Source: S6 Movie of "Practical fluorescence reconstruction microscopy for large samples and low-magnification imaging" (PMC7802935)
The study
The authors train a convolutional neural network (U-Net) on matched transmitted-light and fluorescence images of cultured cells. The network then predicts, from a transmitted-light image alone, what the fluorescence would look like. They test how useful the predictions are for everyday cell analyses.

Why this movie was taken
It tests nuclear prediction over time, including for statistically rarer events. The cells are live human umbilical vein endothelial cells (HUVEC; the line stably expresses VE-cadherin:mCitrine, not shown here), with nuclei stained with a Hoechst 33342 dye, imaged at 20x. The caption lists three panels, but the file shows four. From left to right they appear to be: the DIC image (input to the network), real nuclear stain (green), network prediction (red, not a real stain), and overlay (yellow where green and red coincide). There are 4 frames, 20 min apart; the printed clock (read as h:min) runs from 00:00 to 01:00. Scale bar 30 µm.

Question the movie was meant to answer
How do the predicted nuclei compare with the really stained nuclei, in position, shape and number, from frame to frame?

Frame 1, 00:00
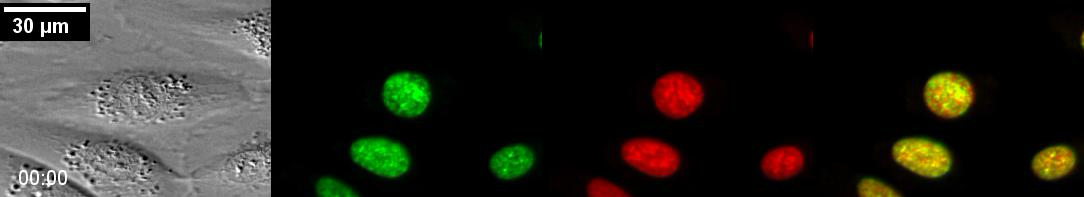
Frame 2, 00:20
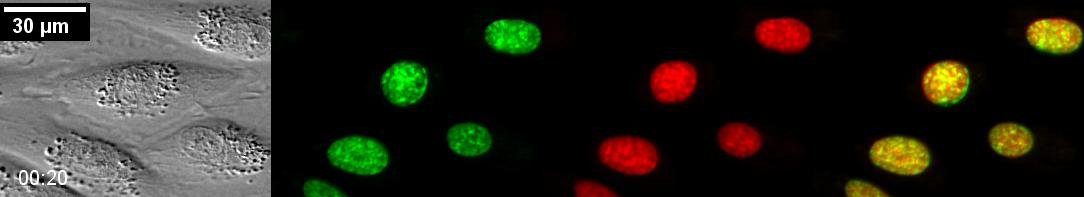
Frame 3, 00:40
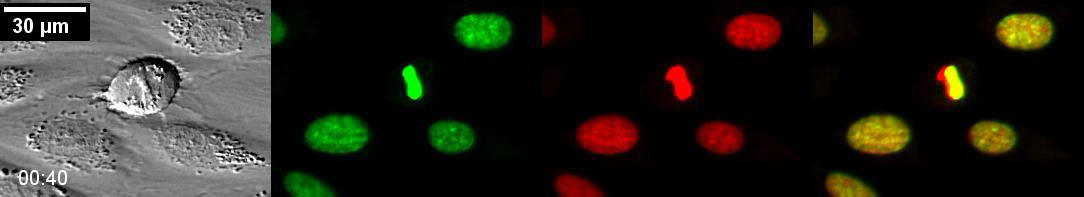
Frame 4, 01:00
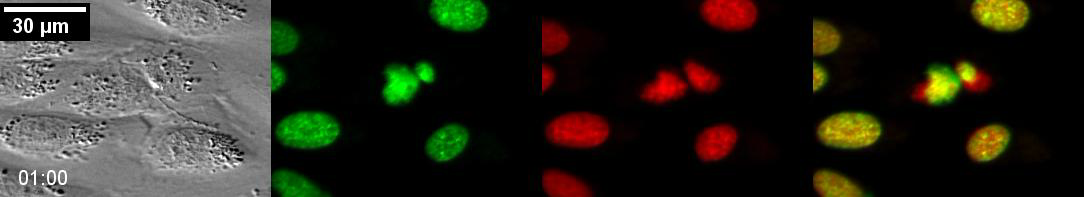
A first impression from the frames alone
Division ends with strongly unequal DNA masses, possibly gross missegregation or a furrow cutting through unseparated chromatin. Frames show one dense bar at 00:40 and, 20 min later, one large lobed mass about 13 µm across touching a small mass several-fold poorer in Hoechst (about 4:1 in the earlier notes). Their sum is near the prophase total, so little DNA seems lost. Normal daughters should carry equal DNA, and a nucleus turned on edge should keep its integrated signal in widefield. The large mass could hold most of both sister sets (cut-like or bridged chromatin), or tilt could project one set over the other. The plate was central in the rounded cell, so an off-centre plate does not readily explain it. Hoechst plus excitation light is a known source of DNA damage and could contribute.

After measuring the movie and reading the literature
One dividing cell splits its DNA unevenly
In one cultured human endothelial cell, filmed once after division, the doubled DNA appears split about 3.4 to 1 between two touching masses on either side of the new cell boundary, although two overlapping equal sets cannot be ruled out.

A normal mitosis gives each daughter the same DNA. In one endothelial cell of this movie, at one time point, the projected Hoechst does not look equal. Two tests that would settle it, a z-stack and later frames, cannot be run here.

The imbalance is in the pixels. At 01:00 a large lobed mass touches a small one, 190k against 55k grey levels, a ratio of 3.4. Whole nuclei in the crop fall into two classes in a 2:1 ratio. The parent movie S4 contains the same field, and its nuclei form two peaks near 2100 and 4050 units, as expected for 2C and 4C. This cell stays near 4C before and after division (3956, 4044, then 3978). So little DNA was lost; it lies about 3.0C to 0.9C.

Saturation and display gamma do not remove this. The least-signal cut gives 77:23, and the best equal-mass straight cut crosses three times more signal. Moving and turning the cut gives 63-81%. With a coarse cut in S4, this cell reads 80:20, one other separated division 57:43, and six touching pair-frames 50:50 to 54:46. That is unequal in one of two divisions, too few for a rate. The coarse cut is also fallible: cell B, one unseparated mass, reads 80:20, 83:17 and then 56:44, and coarse splitting gives about 4:1 on a lobed nucleus that was not seen dividing. The ratio therefore rests on the S6 crop.

In DIC two flat bodies meet at a bright ridge, and the Hoechst waist follows it. This favours a truly unequal partition, about 0.55. Overlap is the main rival, about 0.3: over half of the right set would have to lie over the left daughter. Tilt alone cannot change integrated signal, but overlap can. Mechanism is untested. Missegregation, a bridge, and a cut through chromatin look alike here, and Hoechst with light is only a possible contributor because no dark control exists.

The paper uses this movie only to show that divisions can be predicted, and Figs 4, 5 and S8 do not show this cell.

Unequal daughter DNA is already known. PMC6123973 reports it with Hoechst dosing in polyploid and multipolar cells, and PMC2289843 in multipolar transformed cells, with none among over 9,000 normal-looking bipolar divisions for the probed chromosomes. What is left is one dosed 4C endothelial cell with a single plate.

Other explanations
1. Projection overlap of two equal sets (about 0.3). For: touching daughters, no z-stack, and the brightest part of the large mass is a central band. Against: about 1.1C, over half of the right set, would have to lie across the ridge over the left daughter. Tilt alone does not change integrated signal. Not excluded.
2. Transient bridged telophase that evens out later (about 0.07). For: no later frame. Against: DIC already shows flat, respread daughters.
3. Tripolar division with two sets in one daughter (a sub-case of unequal partition, low). For: lobed large mass. Against: one straight plate at 00:40; an even three-way split predicts 2.7C:1.3C.
4. Saturation, display, defocus or compression (under 0.05). Against: total stays near 4C and neighbours are stable.
5. DNA loss or a dying-cell fragment (under 0.03). Against: total kept; bodies respread.
6. Hoechst or light as the cause: untested, no dye-free or dark control. Notched or C-shaped 4C nuclei exist in the field (cells D, E), some already in frame 1, which shows neither cause nor its absence.

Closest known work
Nearest: PMC6123973 (opened by passages). Live-cell Hoechst 33342 DNA content plus H2B-GFP; Fig 4 reports asymmetrical separation of DNA between daughters, bridges, and tripolar or quadripolar cases. Same: phenomenon and dose method. Differs: the Fig 4a example is polyploid and other asymmetric cases came from multipolar spindles. What is left as new: one HUVEC with 4C DNA and a single bar-like plate.
PMC2289843 (opened by passages): multipolar mitoses of transformed cells distribute DNA very unequally; over 9,000 morphologically normal bipolar ana-telophases had equal numbers of the probed chromosomes, which makes a gross bipolar error unlikely beforehand.
PMC10509460 (opened by passages): SiR-DNA plus light causes severe anaphase bridges; possible mechanism, different dye and cells.
PMC10620154 (opened by passages): strong light prolongs mitosis in RPE1.
PMC4939973, PMC2719800, PMC12940321: search hits only, not opened.
No search hit described this in HUVEC; that is a limited search.

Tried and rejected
Saturation and display gamma, DNA loss: none removes the imbalance. Cut placement widens it to 63-81% without reaching parity. The automatic search for two-peaked 4C objects mostly returned textured single nuclei, lobed nuclei or touching neighbours, with false ratios up to 4.4:1, so it gives no division-error rate. The cut of a check inflates totals (4703 against 3978 for this cell), so only its fractions are used. Its controls are six touching pair-frames, some probably the same pair at two times and one probably including a rounding cell. Frame 3 was dropped as clipped. Cell B was not counted as a repeat. Cell A was not followed to frame 4. SiR-actin (S5) was too coarse to place the furrow.

